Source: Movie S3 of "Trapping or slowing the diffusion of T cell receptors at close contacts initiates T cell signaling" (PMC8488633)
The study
The authors attach Fab- or ligand-based adducts of different size and tethering to T cell receptors (TCRs), let the T cells settle on supported lipid bilayers that mimic an antigen-presenting cell, and test how TCR position and mobility relate to signalling.

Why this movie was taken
It is one of a set of single-molecule TIRF movies, one per adduct. Jurkat T cells were labelled sparsely with TMR-conjugated UFabRO, an anti-CD3ε Fab extended with the 21 nm extracellular region of CD45RO and without a tag to bind the bilayer. Right panel: labelled TCRs (bright spots). Left panel: Alexa 488-CD58 on the bilayer, which binds CD2 on the T cell; it was imaged before and after tracking, so it is probably a static picture. The yellow-green outline, from thresholding CD58, marks the CD58 accumulation zone (close contact). Magenta circles mark only spots localised inside it; track colours are arbitrary, and only tracks over 20 frames are shown. 200 frames at about 12 Hz, about 17 s, taken after contacts had formed. Scale bar 2 µm.

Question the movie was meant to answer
How do TCRs carrying this adduct move, and where are they relative to the CD58 zone?

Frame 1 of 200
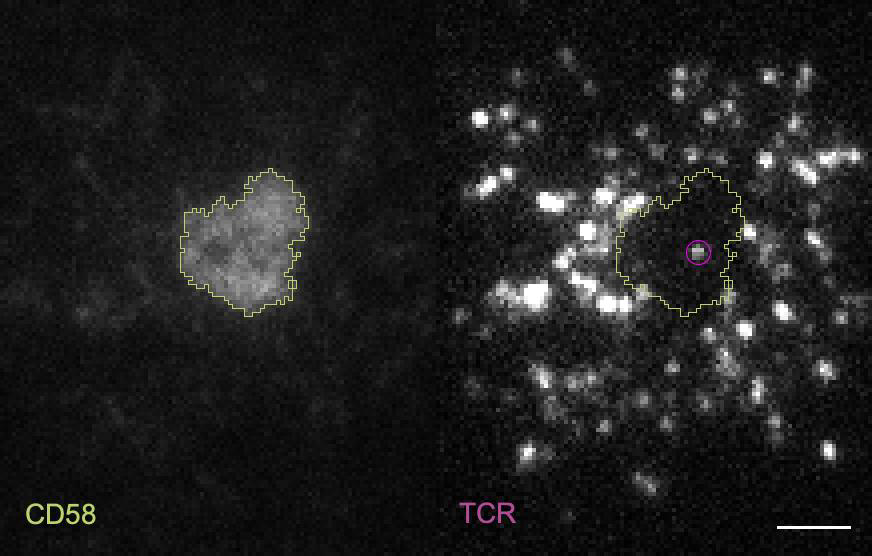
A Jurkat T cell is resting on a bilayer that stands in for an antigen-presenting cell. Its CD2 binds bilayer CD58, and in other work this pair spans roughly 14 nm, pulling the two membranes into a close contact. A normal TCR is short enough to fit there, whereas the large phosphatase CD45 tends to be excluded; in the kinetic-segregation model, this leaves TCR phosphorylation by Lck less opposed. Here the TCR itself has been made tall: UFabRO adds the 21 nm CD45RO ectodomain through an anti-CD3ε Fab. With no tag to hold it to the bilayer, any effect on position should come from size rather than binding. The experiment asks whether these TCRs can enter the contact and how they move.

The contact is already established, with CD58 concentrated in one patch about 3–4 µm across. Labelled TCRs are plentiful around it, some crowded against one flank, but the interior is almost empty, with a single dim localisation. TIRF should favour the closer membrane inside, so poor illumination is an unlikely cause. Size exclusion probably explains the gap. The lone spot may be a TCR that slipped in or a stray fluorophore, and one frame cannot show mobility.

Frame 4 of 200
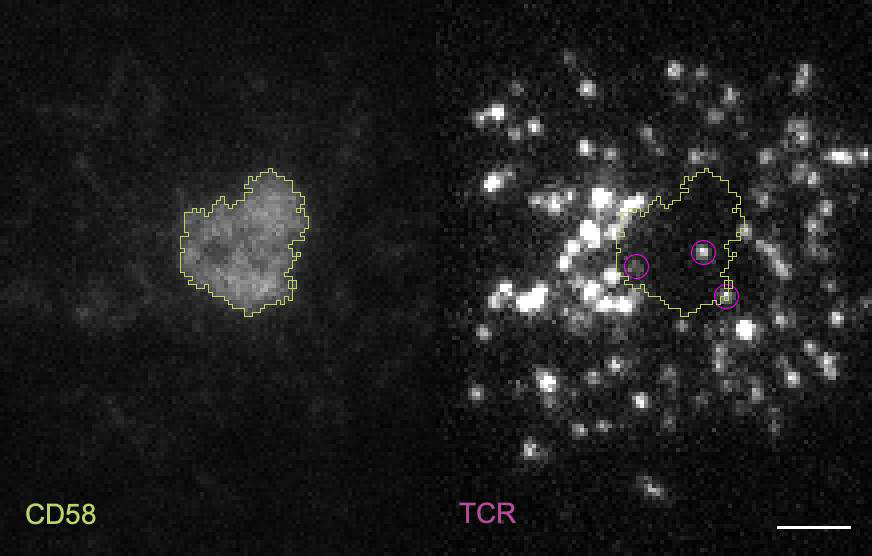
The tall TCRs remain almost entirely outside the close contact over this quarter second, although many are visibly mobile. The surrounding receptor pattern rearranges between frames, as expected for membrane diffusion, while several bright spots crowded along one flank hold their places. These could be slowed receptors or unresolved groups, so persistent crowding need not mean that one receptor is immobile.

The interior molecule is present in all four frames and shifts by only about 0.15 µm, making a momentary noise peak unlikely. It may be a TCR that is slowed inside the contact, or labelled Fab stuck to the bilayer. Two more localisations appear from frame 3. One straddles the boundary, where weak signal was already present. The other lies about 0.4 µm inside the crowded flank and holds within 0.1 µm into frame 4, but it is faint beside the glare of the crowd. A bright receptor sat at that rim in frame 2, so a short dip is possible, but the fainter signal need not be the same molecule and no crossing is clear. Size exclusion still fits best, probably as a leaky barrier rather than an absolute one.

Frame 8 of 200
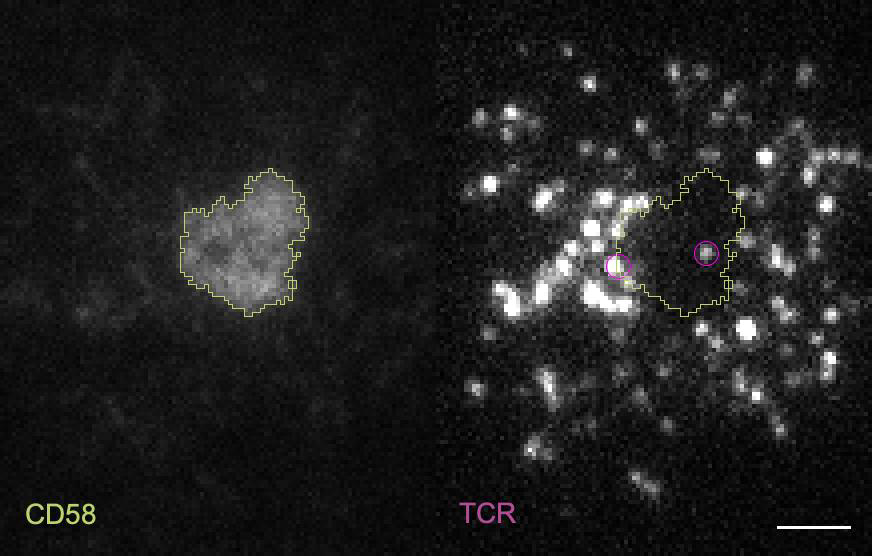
The CD58-rich contact continues to keep the tall TCRs at its border. Over about a third of a second, marginal localisations come and go on both sides, but none can be followed into the interior. The two from the previous note are gone by frame 6; departure, bleaching or weak detection could each explain that. A bright signal then appears on the crowded flank and stays at the edge in frames 7 and 8. It probably comes from a receptor, or several, arriving from just outside, although the crowding obscures its identity. Brief probing of the rim fits a size barrier, but the thresholded outline is too approximate to prove penetration.

The interior molecule persists, wandering by about 0.2 µm and partly returning. That range is compatible with slow membrane diffusion and makes a rigidly stuck Fab somewhat less likely, but the interval is too short to establish confinement. Outside, many receptors keep rearranging, while a bright spot beside the contact barely moves, so slow motion is not unique to the interior.

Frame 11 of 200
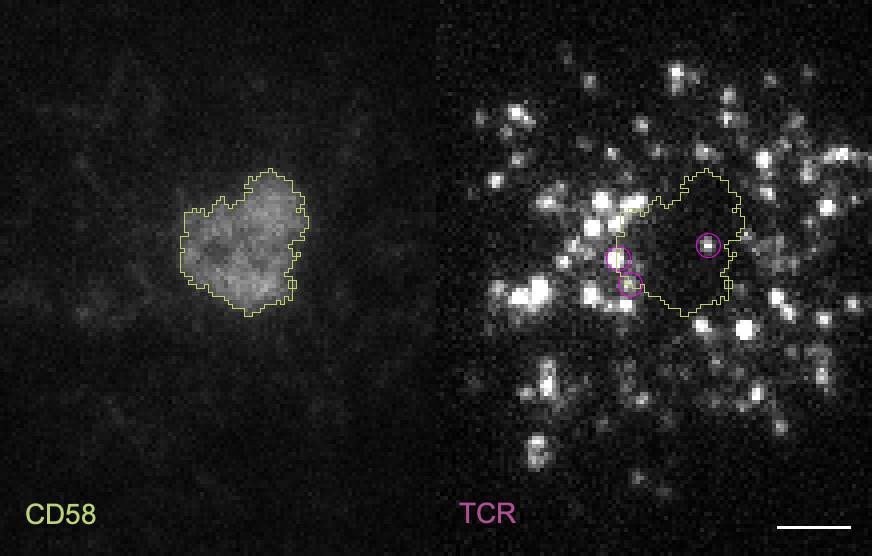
The contact still holds the tall TCRs at its rim: over this quarter second, none can be followed from the border into the interior. Two marginal localisations now persist side by side on the crowded flank. The bright one keeps straddling the boundary, while a dimmer one, where weak signal already existed at frame 8, is marked from frame 9 and stays just inside. Both may be receptors held where the membrane gap begins to narrow, though the blurred, thresholded edge could equally place outside receptors within the outline.

The interior molecule shifts about 0.2 µm in small steps while the bright spot beside the contact stays put, so stage drift is unlikely. This favours a slowly diffusing molecule over a rigidly stuck Fab. After nearly a second, it has not left the contact, but it still cannot establish confinement. Receptors outside keep regrouping; their brighter overlaps may be chance encounters rather than clustering.

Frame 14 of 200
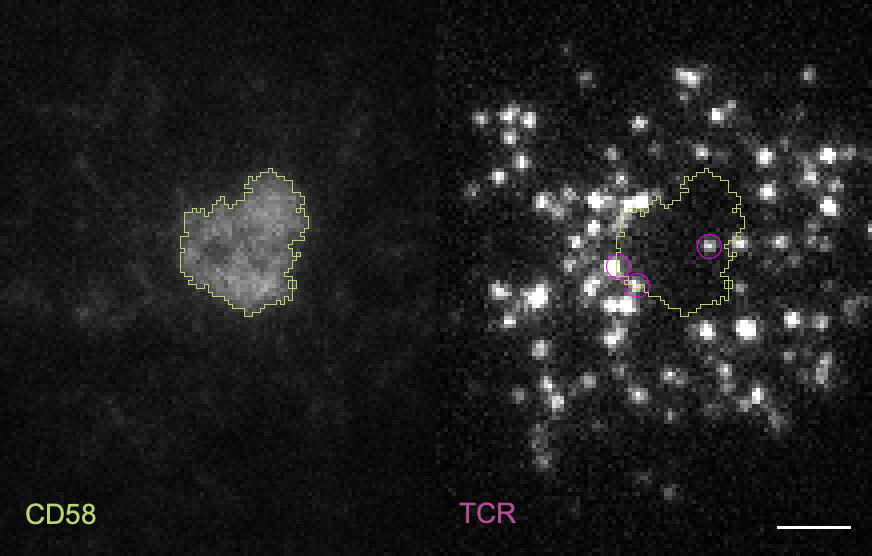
The two receptors at the contact's crowded flank move along its edge rather than into it, as expected if the narrowing membrane gap resists a tall TCR but leaves lateral diffusion free. The brighter one shifts about 0.25 µm along the rim, nearly all in one frame, then pauses; the dimmer one creeps under 0.2 µm along the slanting margin. Such short paths could be chance, and exchange with a neighbour in the crowd cannot be excluded. Still, mobility at the border weakens the idea that these receptors are simply trapped there.

On the opposite flank, hazy signal sharpens into a distinct spot at the border by frame 14, but it is not localised inside. A receptor has probably arrived or slowed enough to be resolved.

The interior molecule wanders about 0.1 µm and returns, dimming briefly but not vanishing. It now lies about 0.3 µm from where it was in frame 1, whereas a bright spot outside has stayed within about 0.05 µm. Localisation error around a fixed point cannot explain that, so slow diffusion inside the contact fits better than a rigidly held molecule.

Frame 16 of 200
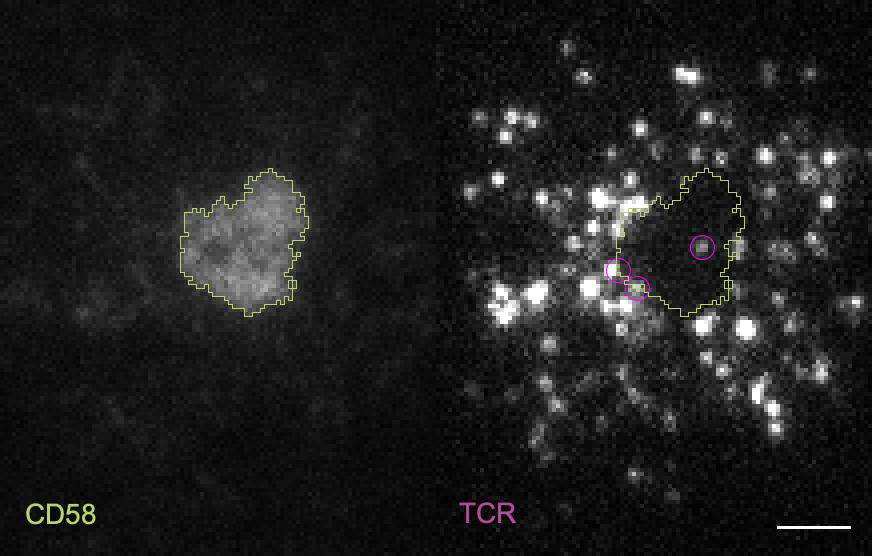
The contact still keeps the tall TCRs out, while receptors outside it regroup quickly. Over these two frame steps, several gather into a bright group well away from the contact, and others blur into haze near the crowded flank, probably because they move during the exposure. Crowding therefore also occurs away from the rim, where the contact edge cannot be its cause.

The bright rim receptor slides only about 0.1 µm further along the edge, then stops. Its dimmer neighbour goes undetected for one frame and reappears within 0.1 µm, with faint signal there throughout, so a missed detection is likelier than exit and re-entry. On the opposite flank, the newly sharpened spot blurs along the border without entering, so any slowing there was brief.

The interior molecule steps about 0.2 µm deeper into the contact in the last frame, dimming and spreading. Motion blur during slow diffusion could explain both, but weaker signal also makes its position less certain.

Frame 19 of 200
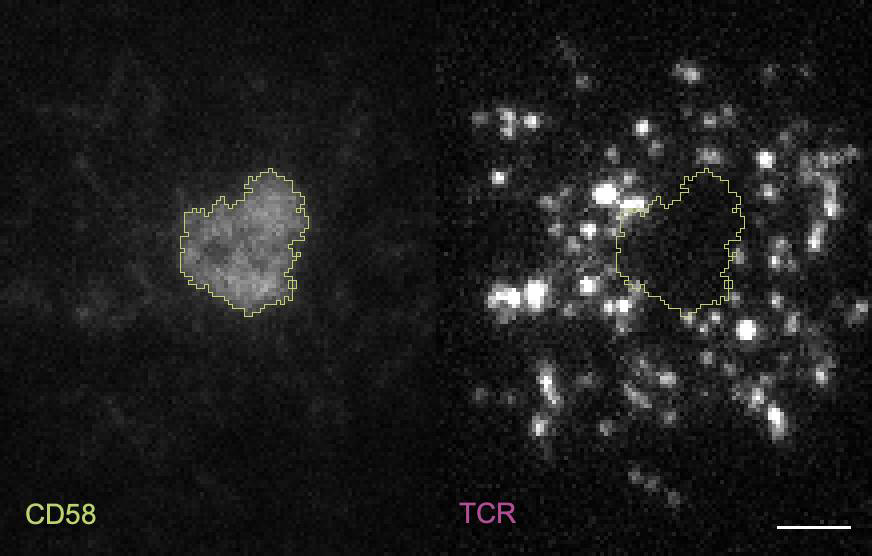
The contact is now empty of localised tall TCRs, though nothing shows receptors being driven out. The interior molecule disappears in a single frame, at frame 17, and has not returned by frame 19. Leaving would have required a jump of about 0.8 µm to the nearest edge, against earlier steps of 0.2 µm or less, so bleaching or blinking of one TMR is likelier than escape. The molecule may therefore still be there, unseen, and its lifetime of about 1.3 s is a minimum rather than a residence time.

The bright rim receptor holds its place through frame 18, then vanishes in one step. If it was several receptors, simultaneous bleaching would be unlikely; a single receptor could have bleached or diffused back into the crowd. Its dimmer neighbour loses its localisation too, but faint signal remains, so departure is not established. Receptors outside stay abundant and mobile, and none is seen entering, which still fits size exclusion.

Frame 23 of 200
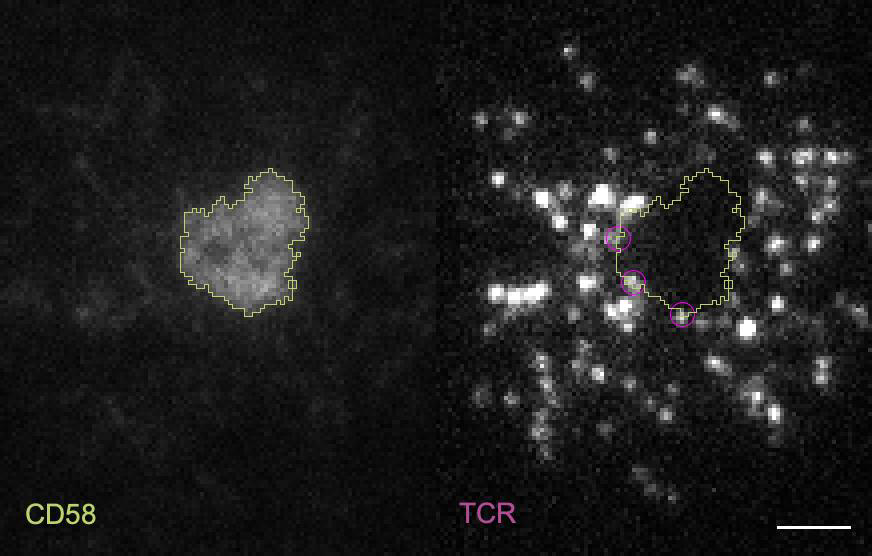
The tall TCRs keep meeting the edge of the contact without getting past it, now at several places around it. Localisations inside the outline rise from none to three by frame 23, but all lie on the margin and the interior stays dark, so this is not a burst of entry.

On the crowded flank, a receptor is localised again from frame 20, where faint signal had remained, and then stays within about 0.1 µm. The dimmer neighbour had probably been missed rather than lost, though a replacement from the crowd is possible. At the contact's tip, weak signal already present at frame 19 is localised from frame 21 and lingers at the edge for three frames, consistent with slowing where the gap narrows. The third localisation, faint and on the crowded side, lasts one frame so far. Across the contact, a border spot brightens at frame 22 and fades without being localised inside.

The interior molecule has been dark for seven frames, about 0.6 s, which makes bleaching likelier than a brief blink.

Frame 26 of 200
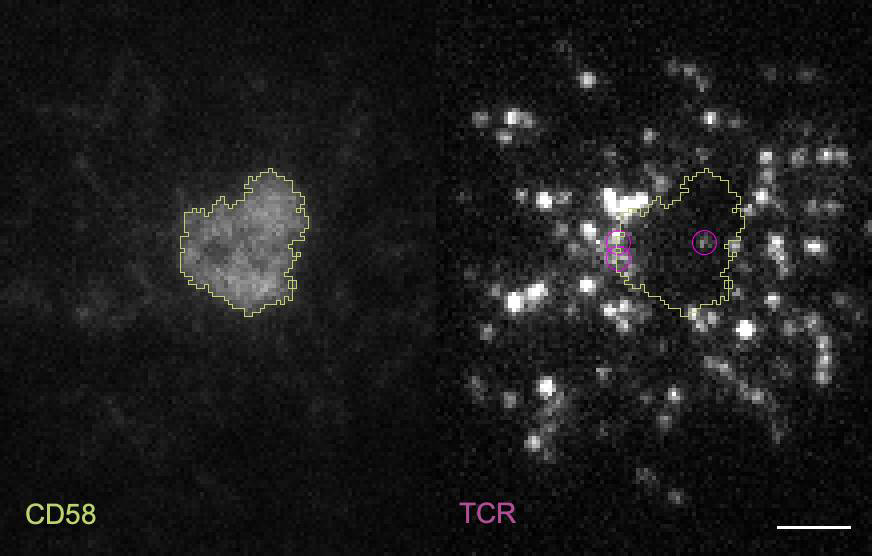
Inside the otherwise empty contact, one tall TCR, or at least one labelled Fab, becomes visible again. It appears at frame 25 about 0.6 µm from the nearest edge, with no crossing seen, and steps about 0.2 µm by frame 26. Entry within one frame would need faster motion than that step. It lies about 0.4 µm from where the earlier interior molecule was last seen, a distance that molecule's slow wandering could cover in 0.7 s, so recovery from a dark state is plausible and my preference for bleaching looks weaker. But it is less than half as bright as the earlier one usually was, so another molecule or a stray fluorophore remains possible.

At the border, receptors still exchange without going deeper. The lower receptor on the crowded flank fades through frame 24 and is not localised at 25. Haze just outside the contact then resolves into two marginal localisations further up that flank by frame 26, probably receptors that slowed there. At the tip, signal persists through all four frames after losing its localisation, so that receptor seems to linger across the edge rather than leave.

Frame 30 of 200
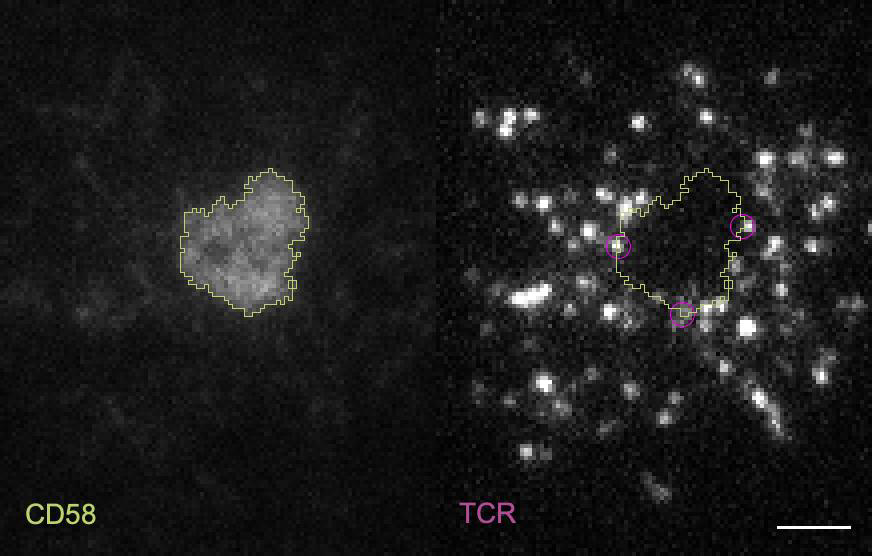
At least one fluorescent molecule now reaches well inside the contact, the first sign that the barrier to tall TCRs might be crossed. A faint, diffuse signal near the contact's lower margin at frame 27 is followed by a localisation about 0.6 µm inside, then a compact, bright one about 1 µm inside at frame 29. By frame 30 the interior is dark. One receptor could have dipped in and left, but steps of roughly 0.8 µm per frame, then an exit of at least 1 µm, would be unusually fast for a TCR. The sudden brightness also suggests separate molecules, perhaps including unbound Fab briefly touching down.

The dim interior molecule lasts only through frame 27, so it may have blinked off again, or it was a stray all along.

At the rim, one receptor on the crowded flank stays nearly still. On the opposite flank a receptor just outside slides along the edge without entering.

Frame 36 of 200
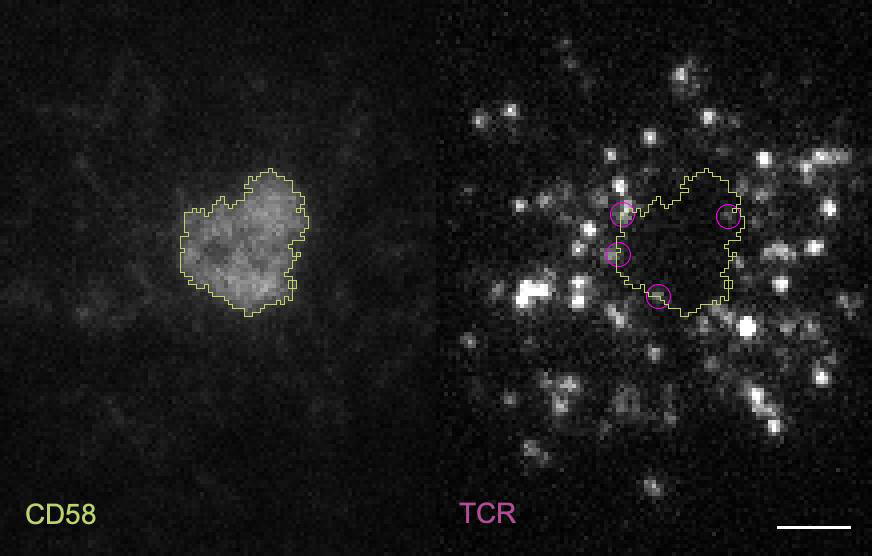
The contact still excludes most tall TCRs, but a few now linger at its margin or slightly inside. On the opposite flank, a dim molecule about 0.3 µm within the outline is localised at frame 32, missed at 33, then holds within 0.1 µm from 34 to 36. It could be the receptor that touched this flank at frame 30, slowed after squeezing in, but that one was brighter, lay 0.5 µm away and cannot be followed through frame 31. Unbound Fab or an unmasked fluorophore also remains possible.

At the lower margin, another dim molecule appears at frame 31 and stays within about 0.25 µm for six frames. That persistence suggests slow motion where the gap narrows, without deeper entry. It need not be the tip receptor, which would have jumped nearly 0.8 µm.

On the crowded flank, the dense group at the upper corner disperses by frame 33, favouring chance overlap over a stable cluster, and signal returns to that corner by 36. The deep interior stays dark.

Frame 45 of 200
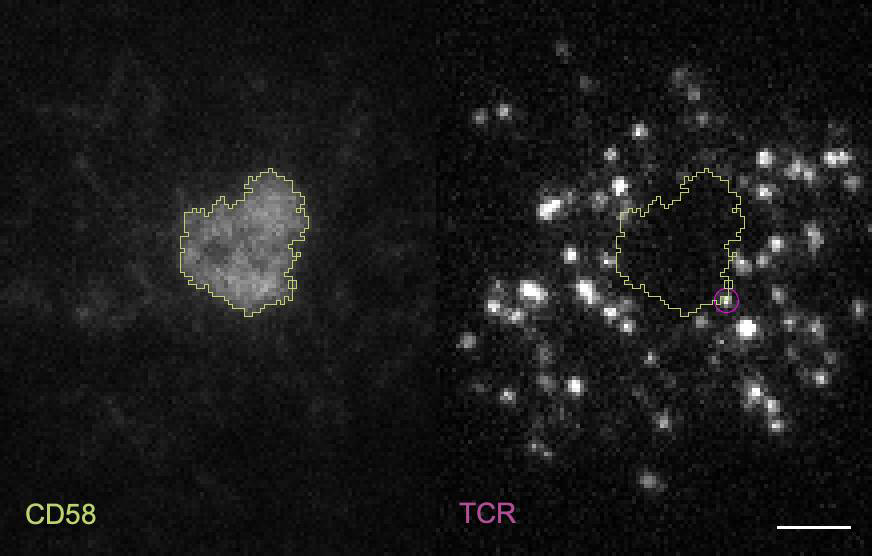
The tall TCRs end this 0.75 s with the contact's interior still dark: marginal receptors come and go, and none is seen moving deeper. The dim molecule just inside the opposite flank stays within about 0.1 µm through frame 43, then is missing at 45. Such stillness for most of a second favours a held molecule, perhaps a trapped TCR or adsorbed Fab, over a freely diffusing receptor. Bleaching or blinking could end its signal, but the edge is only 0.3 µm away, so a quick exit is possible too.

The lower-margin molecule is also lost by frame 39. On the crowded flank, the lower receptor brightens at 39 and is gone by 41, while the upper corner gains and loses localisations, consistent with repeated short visits. By 45 a bright receptor has arrived at another corner, probably from the haze just outside.

Nearly 2 µm from the contact, receptors gather into a bright group by frame 41 that persists to 45, again showing that crowding does not require the contact edge.

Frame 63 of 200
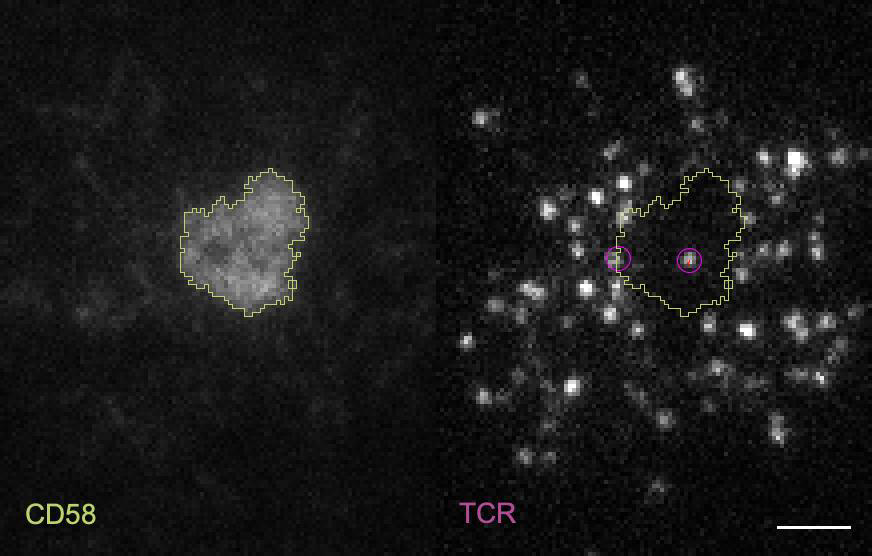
The contact stays closed to most tall TCRs, but a held or slowly moving molecule now shines deep inside it. The molecule is absent at frame 57, appears at full brightness at 58 about 1 µm from the nearest edge, and shifts only about 0.1 µm by 63. Diffusing in from outside within a single frame would have needed far faster motion than it then shows, so it probably appeared in place: a receptor trapped earlier whose dye recovered from a dark state, or Fab that landed there. Its path is now drawn, so it must belong to a track longer than 20 frames, which argues against noise or a brief touchdown.

Just inside the opposite flank, a dim molecule shows on and off between frames 49 and 60, always in almost the same spot, favouring blinking of one held molecule over repeated entry. Across the contact, a receptor, or successive ones, straddles the border from about 52 to 63 without going deeper. The corner receptor loses its localisation by 48. Outside, one bright spot barely moves for 1.5 s, so immobility does not require the contact.

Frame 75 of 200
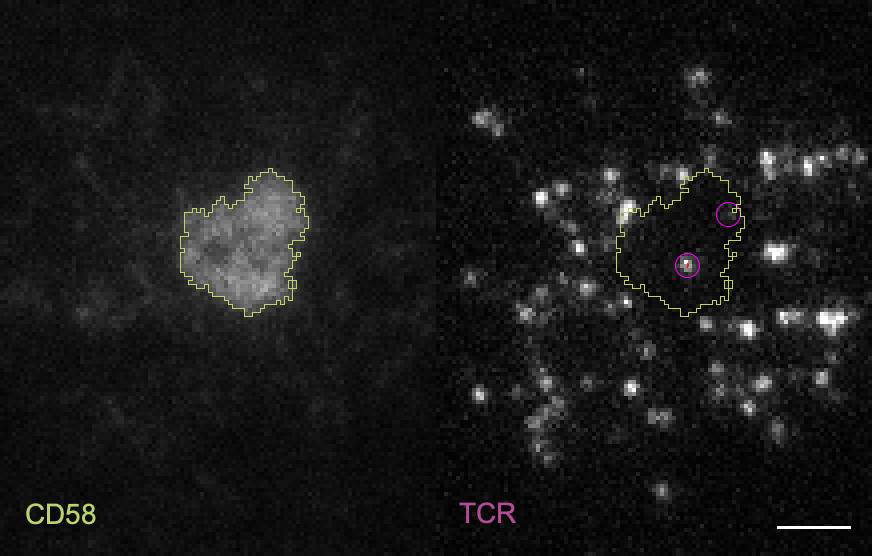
The contact still holds one molecule almost still deep inside, while tall TCRs outside keep exchanging. Over this second the interior molecule makes a single small shift of about 0.1 µm between frames 65 and 67, then stays within roughly 0.05 µm, close to what localisation error alone could give. A freely diffusing receptor would probably have strayed further, so it now looks held rather than slowly moving. A TCR pinned in the narrow gap and Fab stuck to the bilayer would look the same.

Just inside the opposite flank, a dim molecule is localised at 65 and 67, missing at 69 and 71, and back within about 0.05 µm at 73 and 75, though barely above background. This strengthens the case for one held, intermittently detected molecule over repeated entry.

On the crowded flank, border localisations at 63 and 71 lie about 0.3 µm apart and go no deeper. A bright spot outside the contact is equally still, so being held does not require the contact.

